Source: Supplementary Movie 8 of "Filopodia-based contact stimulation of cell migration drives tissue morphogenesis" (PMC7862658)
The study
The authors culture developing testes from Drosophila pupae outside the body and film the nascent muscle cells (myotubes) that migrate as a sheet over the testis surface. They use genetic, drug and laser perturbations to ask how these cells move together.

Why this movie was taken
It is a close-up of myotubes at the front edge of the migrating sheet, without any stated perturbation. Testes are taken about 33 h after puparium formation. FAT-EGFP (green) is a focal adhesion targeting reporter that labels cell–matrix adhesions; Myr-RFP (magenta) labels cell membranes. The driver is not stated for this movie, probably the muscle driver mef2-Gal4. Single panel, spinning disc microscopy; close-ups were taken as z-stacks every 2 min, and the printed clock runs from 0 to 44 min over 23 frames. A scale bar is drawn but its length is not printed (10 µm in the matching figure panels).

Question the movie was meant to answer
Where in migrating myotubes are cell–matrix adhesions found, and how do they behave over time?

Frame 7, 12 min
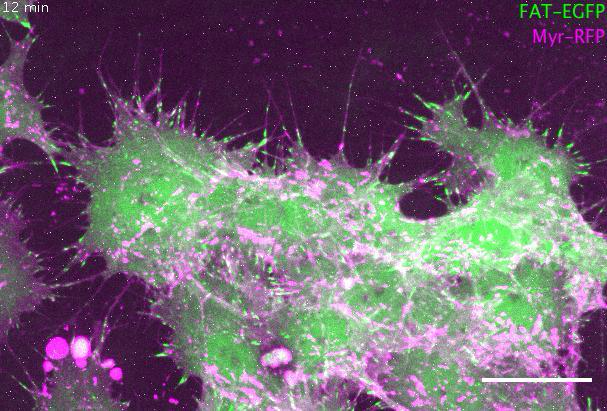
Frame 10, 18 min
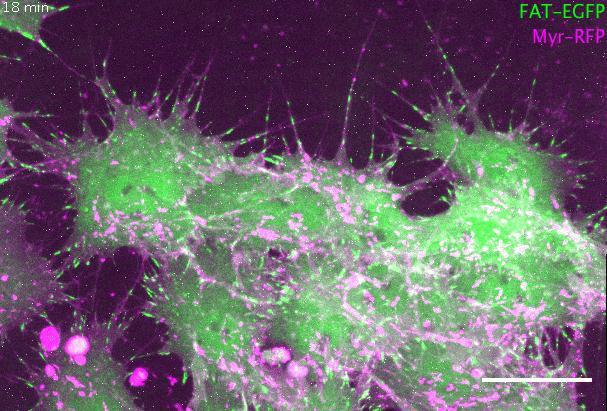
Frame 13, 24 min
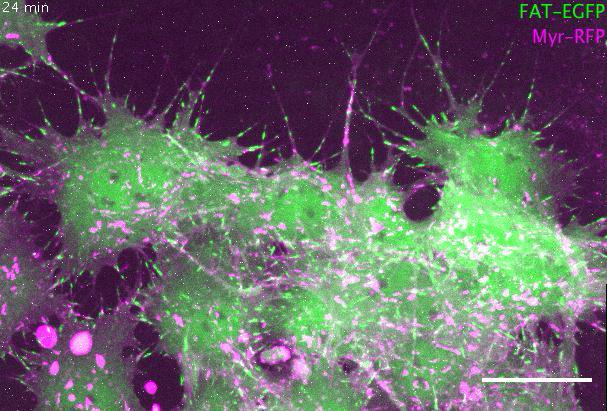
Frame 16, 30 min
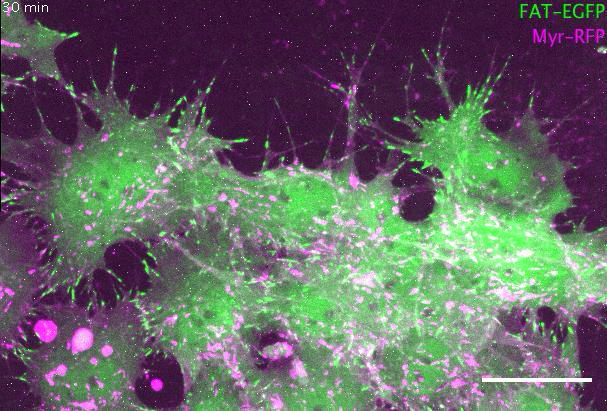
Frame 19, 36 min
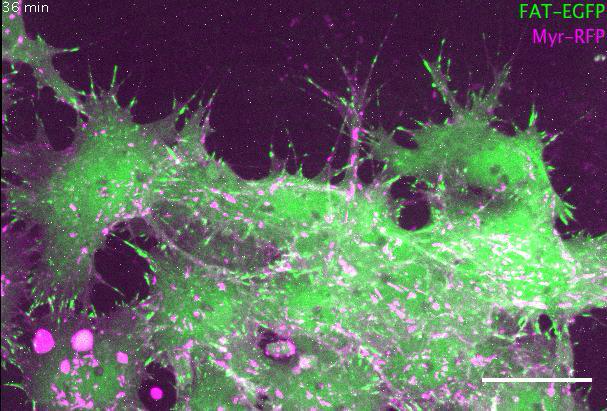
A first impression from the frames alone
One filopodium matures into a long-lived, branching, adhesion-studded stalk. Frames: a thin filopodium with several FAT-EGFP streaks is evident by about 12–18 min, thickens and carries bright Myr-RFP segments at 22–28 min, and by 32–44 min bears a tree of streaked branches near its far end. The margin at its base hardly advances. Most other filopodia turn over or are absorbed by spreading membrane. Inference: this may be a distinct structure, an arbor used to explore and anchor far ahead of the cell body, not a filopodium waiting to be filled in. Several filopodia bundling together could look the same.

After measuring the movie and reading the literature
Long filopodium thickens and branches into a tree
At the front of a sheet of migrating fly muscle cells, one hair-like feeler lasts about 40 minutes, thickens and sprouts branches studded with adhesion spots; the paper already prints this very structure as a branched filopodium, together with a neighbour that also branches.

What is untested comes first: this movie cannot tell why the stalk forms or what it does. It has no single-cell label or cytoskeletal marker, and with two branched stalks there is no useful count of outcomes.

These muscle cells advance on filopodia, without the flat membrane sheet most crawling cells use. The first reader picked one filopodium on a stalled margin and proposed that it becomes a distinct, long-lived arbor.

The event is real, in one example. At 6-8 min there is one thin ridge on that margin. At mid-height it is 3-4 px wide up to frame 14; it brightens strongly by 24 min and is 8 px wide in frames 15-16, after which neighbours contaminate the width. Arms around its node rise from two at frame 13 to five or six from frame 15 on. It is still there at 44 min. No frames repeat, the background is flat, and overall red falls while the stalk brightens. Its base margin does not advance; part of the apparent retreat may be registration.

Is it special? It is the longest of 192 tracks, 36 min against a median of 12, but two others reach 34 min. A right-lobe filopodium, judged by eye, forks by frame 8, widens, and persists as a branched prong while cell body takes up its lower shaft. So of two branched stalks here, one was partly filled in and this one was not. Elsewhere the support is partial: Movie 9 has one branched protrusion already broad at the start; Movie 3 has one branching filopodium, and also a long one that shrinks away within about 16 min. None of four movies repeats the whole course. Nor is the node a fixed outpost: it slides about 5 um baseward, as early adhesion streaks do.

Bundling is partly right. The stalk is one ridge and already branching before a neighbour reaches it, but a second filopodium meets the node by frames 19-20, and right-lobe filopodia cross it. A bundle below the resolution limit cannot be excluded.

The paper prints this structure. Fig. 3g, cropped from this movie, marks this stalk and its right-lobe neighbour under 'Some filopodia build branches'. The text describes beaded adhesions moving rearward, Arp3 at branch points and branching as added anchorage. Fusing filopodia, shaft adhesion maturation and filopodia becoming lasting branches are known in other cells.

Verdict: observation confirmed; a branched filopodium at the long end of the range is likeliest (about 75%), a separate class unlikely (about 8%). What remains new is the life history of one printed structure.

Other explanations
1. Distinct exploratory and anchoring arbor, a separate class from filopodia: about 8%. For: longest of 192 tracks, 5-6 arms, about 5 um or more ahead of a non-advancing margin. Against: 1 neighbouring filopodium takes a similar course; the lifetime sits close to two others; node and adhesions slide toward the base. The deciding test (markers, single-cell label) cannot be run.
2. Several filopodia bundled together make the whole stalk: about 12% as sole cause, and a likely contributor after about 32 min. For: a second leg joins at the node by frames 19-20 and right-lobe filopodia cross it. Against: one ridge in the early frames, and branching at 22-26 min before the second leg arrives. A tight bundle below the resolution limit cannot be excluded.
3. Retraction fibre or remnant tether: under 3%. It extends outward before it branches.
4. Display, drift, focus or splicing artefact: under 2%. No repeated frames, flat background, changes exceed registration. Green saturation rises only to about 2% of pixels.

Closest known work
Nearest: PMC7862658 (source, opened): the same structure printed as a branched filopodium with beaded, rearward-moving adhesions. Left as new: only its 40-min life history, one example.
PMC4167701 (opened at passages): filopodium shaft adhesions mature when overrun by a cycling lamellipodium in fibroblasts, and filopodia can fuse with neighbours; here there is no lamellipodium and the adhesions sit on a freestanding stalk.
PMC2910478 (opened at passages): lateral filopodia collide, converge and fuse in B16F1 cells; similar to the second leg, but within a lamellipodium.
PMC8714070 (opened at passages): neuronal branches that start as filopodia persist, many after invasion by lamellipodia; similar course, different cell, stabilised by microtubules.
PMC5651867 (abstract only): Arp2/3 and integrin move along filopodia to tips for a second extension in a new direction; not this arbor.
PMC5769643 (opened at passages): testis myotube migration; mentions filopodia, no branched stalks in the passages read.

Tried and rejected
Automatic axis tracing above y~80 jumped between branches and hot pixels, so tip positions were not used. Width after frame 17 is contaminated by the neighbouring lobe. The right margin measure after frame 18 reports the lobe, not the base. Mobile debris was unsuitable for drift, so hot pixels were used. The tracker lost the stalk itself after frame 18, so its persistence to frame 23 rests on transects and viewing. The right-lobe stalk was judged by eye and not measured. Movies 17 and 18 were too coarse as viewed to count stalks in rac2 or cdc42 knockdown. Whether Movie 9 is the same testis as Movie 8 could not be decided. Not run: a count of whether branched filopodia precede advance more often than unbranched ones; two branched cases are too few.

